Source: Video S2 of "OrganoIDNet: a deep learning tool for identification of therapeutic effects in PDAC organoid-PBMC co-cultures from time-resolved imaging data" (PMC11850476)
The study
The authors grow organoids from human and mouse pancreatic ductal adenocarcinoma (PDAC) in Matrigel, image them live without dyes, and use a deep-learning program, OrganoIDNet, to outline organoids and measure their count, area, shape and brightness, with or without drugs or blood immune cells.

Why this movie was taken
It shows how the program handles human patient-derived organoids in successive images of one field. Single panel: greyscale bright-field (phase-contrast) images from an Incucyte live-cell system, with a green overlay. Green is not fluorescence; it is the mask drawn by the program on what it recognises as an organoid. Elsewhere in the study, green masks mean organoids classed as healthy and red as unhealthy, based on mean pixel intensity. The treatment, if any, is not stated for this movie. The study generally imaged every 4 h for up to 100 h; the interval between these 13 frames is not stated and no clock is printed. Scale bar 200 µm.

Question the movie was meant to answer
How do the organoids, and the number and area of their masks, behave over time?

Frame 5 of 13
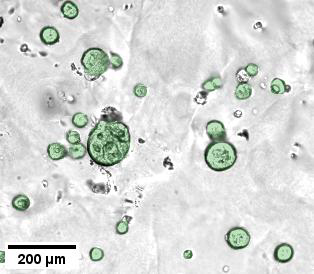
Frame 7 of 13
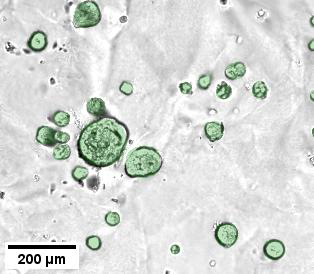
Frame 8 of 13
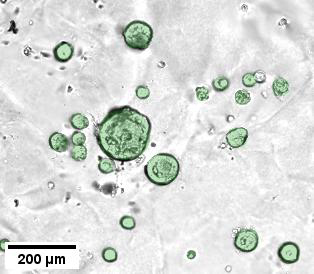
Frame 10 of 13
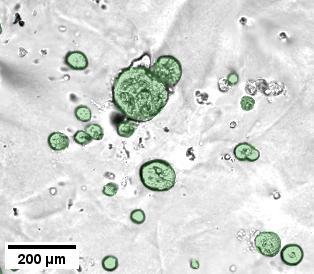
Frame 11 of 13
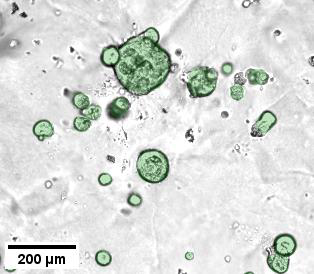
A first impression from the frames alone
Stop-and-go travel coupled to shape: oval with slit-like folds when moving, rounder when parked. Seen (positions by eye, relative to the two small, mutually steady organoids at the lower edge): it runs about 190 µm in frames 5-7, stays within about 30 µm in frames 7-11, then runs again in frames 11-13. It is clearly oval in frames 6-7 and 12-13, with parallel slit-like interior folds in frames 6 and 12-13. It is rounder in frames 8, 9 and 11; frame 10 is mildly oval while parked, a partial counterexample. The notes describe the pieces but not the coupling. Known: epithelial groups can alternate between polarised, moving and apolar, static states. Inference: the organoid may switch between a rounded resting state and a polarised, deformed moving state, with the lumen squeezed during runs. Passive stretching by gel shear would also deform it during transport, which makes the pause informative.

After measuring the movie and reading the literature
Tumour organoid stretches when it travels
In one movie, one of four hand-tracked human pancreatic tumour organoids twice changed from round and parked to stretched and travelling along its long axis, while the gel texture around it mostly stayed behind.

What could not be tested comes first. The files have no beads, depth information, clock or drug treatment of motility, so whether the organoid drives itself is unknown.

In this bright-field movie of human pancreatic tumour organoids, one organoid of about 100 um was said to alternate between rest and travel and to be oval only when travelling. I tracked it, subtracted background drift and fitted its dark rim.

The description holds for this organoid. It is parked in frames 3-5 (3-5 um per step), runs 69 and 134 um, parks in frames 7-11 (4-13 um per step), then runs 57 and 109 um. Its aspect ratio averages 1.30 at the end of the four travelling steps and 1.08 at the end of the eight parked ones. Its long axis lies 3-21 degrees from the direction of travel. Frames 1-5, outside the first reader's window, add another round and roughly stationary period.

The count is small. The switch is seen in 1 of 4 hand-tracked organoids, over two runs, and a test respecting their order gives p=0.17. A second organoid, leaving at lower right, is oval and aligned in both its steps but never parks. The largest organoid shows no correlation, and a fast one at the top stays roundish and mostly unaligned. Frame 10 is oval while parked. The folds are not specific, since lines also appear in round, parked frames. Of four other movies, S5 shows alignment in 8 of 11 fast steps with poor drift support, S4 shows none (6 of 14), and neither has a significant speed-shape link. In S1 and S3 large organoids hardly travel.

Is it carried and stretched by the gel? With the organoid masked out, surrounding texture fits background drift better than the organoid's displacement in three of four fast steps; the fastest step is inconclusive. This argues against bulk gel transport, but the texture may lie in another plane. I put intermittent active migration at about 55%, with local gel flow or neighbour traction the main rival. Elongation accompanies runs; nothing shows that it comes first. Lumen squeezing is untested.

The paper uses this movie only for merging, and the figures I opened (2, 3, 6, 8) never relate shape to motion. The general association is in print: migrating chick gut organoids are often elongated and static ones more spherical (PMC6514079). What remains is one human tumour organoid switching both ways with its axis along its path: a new case of a known kind.

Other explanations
1. Passive transport and stretch by local gel flow or traction from neighbours (about 25%). For: dilute 25% Matrigel if this is the sandwich format (format inferred from the S4-like background); the first run ends beside the largest organoid; the 6-7 texture test is inconclusive. Against: texture stays with drift in 3 of 4 fast steps; the second run leads away from the largest organoid. Shear in another plane is not excluded.
2. Sliding along a gel interface, driven by medium or plate handling (about 10%). For: sandwich geometry. Against: neighbours move in different directions at different times; D shows that transport need not stretch along the path.
3. Identity swap, drift or segmentation artefact (about 3%). Against: continuous size (about 800 rising to 1285 px), contours checked by eye with B2, B5 and B12 refitted, runs present with and without drift correction. Frame interval is unknown and steps of 134 um are large, so identity is inferred from size and look.
4. Chance coincidence of two oval phases with two runs (about 7%). For: circular-shift p=0.17. Against: axis alignment, p=0.001 for B; the 3e-5 for B+C is after-the-fact because C was added once seen; for A-D together p=0.002.

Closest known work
PMC6514079 (passages opened) is the nearest: chicken embryo intestinal organoids in Matrigel. About one in ten migrates, mean 292 um in 24 h (144-458). 'The moving organoids ... frequently had an elongated morphology. Typically, the more static an organoid, the more spherical was its morphology.' Same: travel, elongation, roundness at rest, fusion. Left as new: a human tumour organoid; one organoid switching both ways (1 of 4 tracked); long axis along the path. Its videos were not viewed and could show switching.
PMC7903752 (search abstract only): long-term imaging of pancreas and cholangiocarcinoma organoid behaviour; not opened, may hold related migration data.
PMC10903482 (search abstract only): back-and-forth cell migration inside mammary organoid branches in collagen; not whole-body travel.

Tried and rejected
Automated linking across five movies: no coupling, but it missed B's known runs (merged masks, tight gate), so discarded as a null. First near-field texture match seemed to show gel below B moving with it; B's rim and mask edge were inside the patches. With B masked that patch scored 0.36 at drift against 0.18 at B's displacement in 5-6, and 0.31 against 0.10 in 6-7. Rim darkness as a front-rear marker pointed along travel in f6, f13 and C but not f7 or f12, so no polarity claim. First contours of B2, B5 and A5 included neighbours or debris and were refitted; A10 and D frames remain partly contaminated. A check gave no output and was rerun lighter as a check. The drift-corrected steps of small control organoids were computed in a check but cut off in its output, so they are not used.

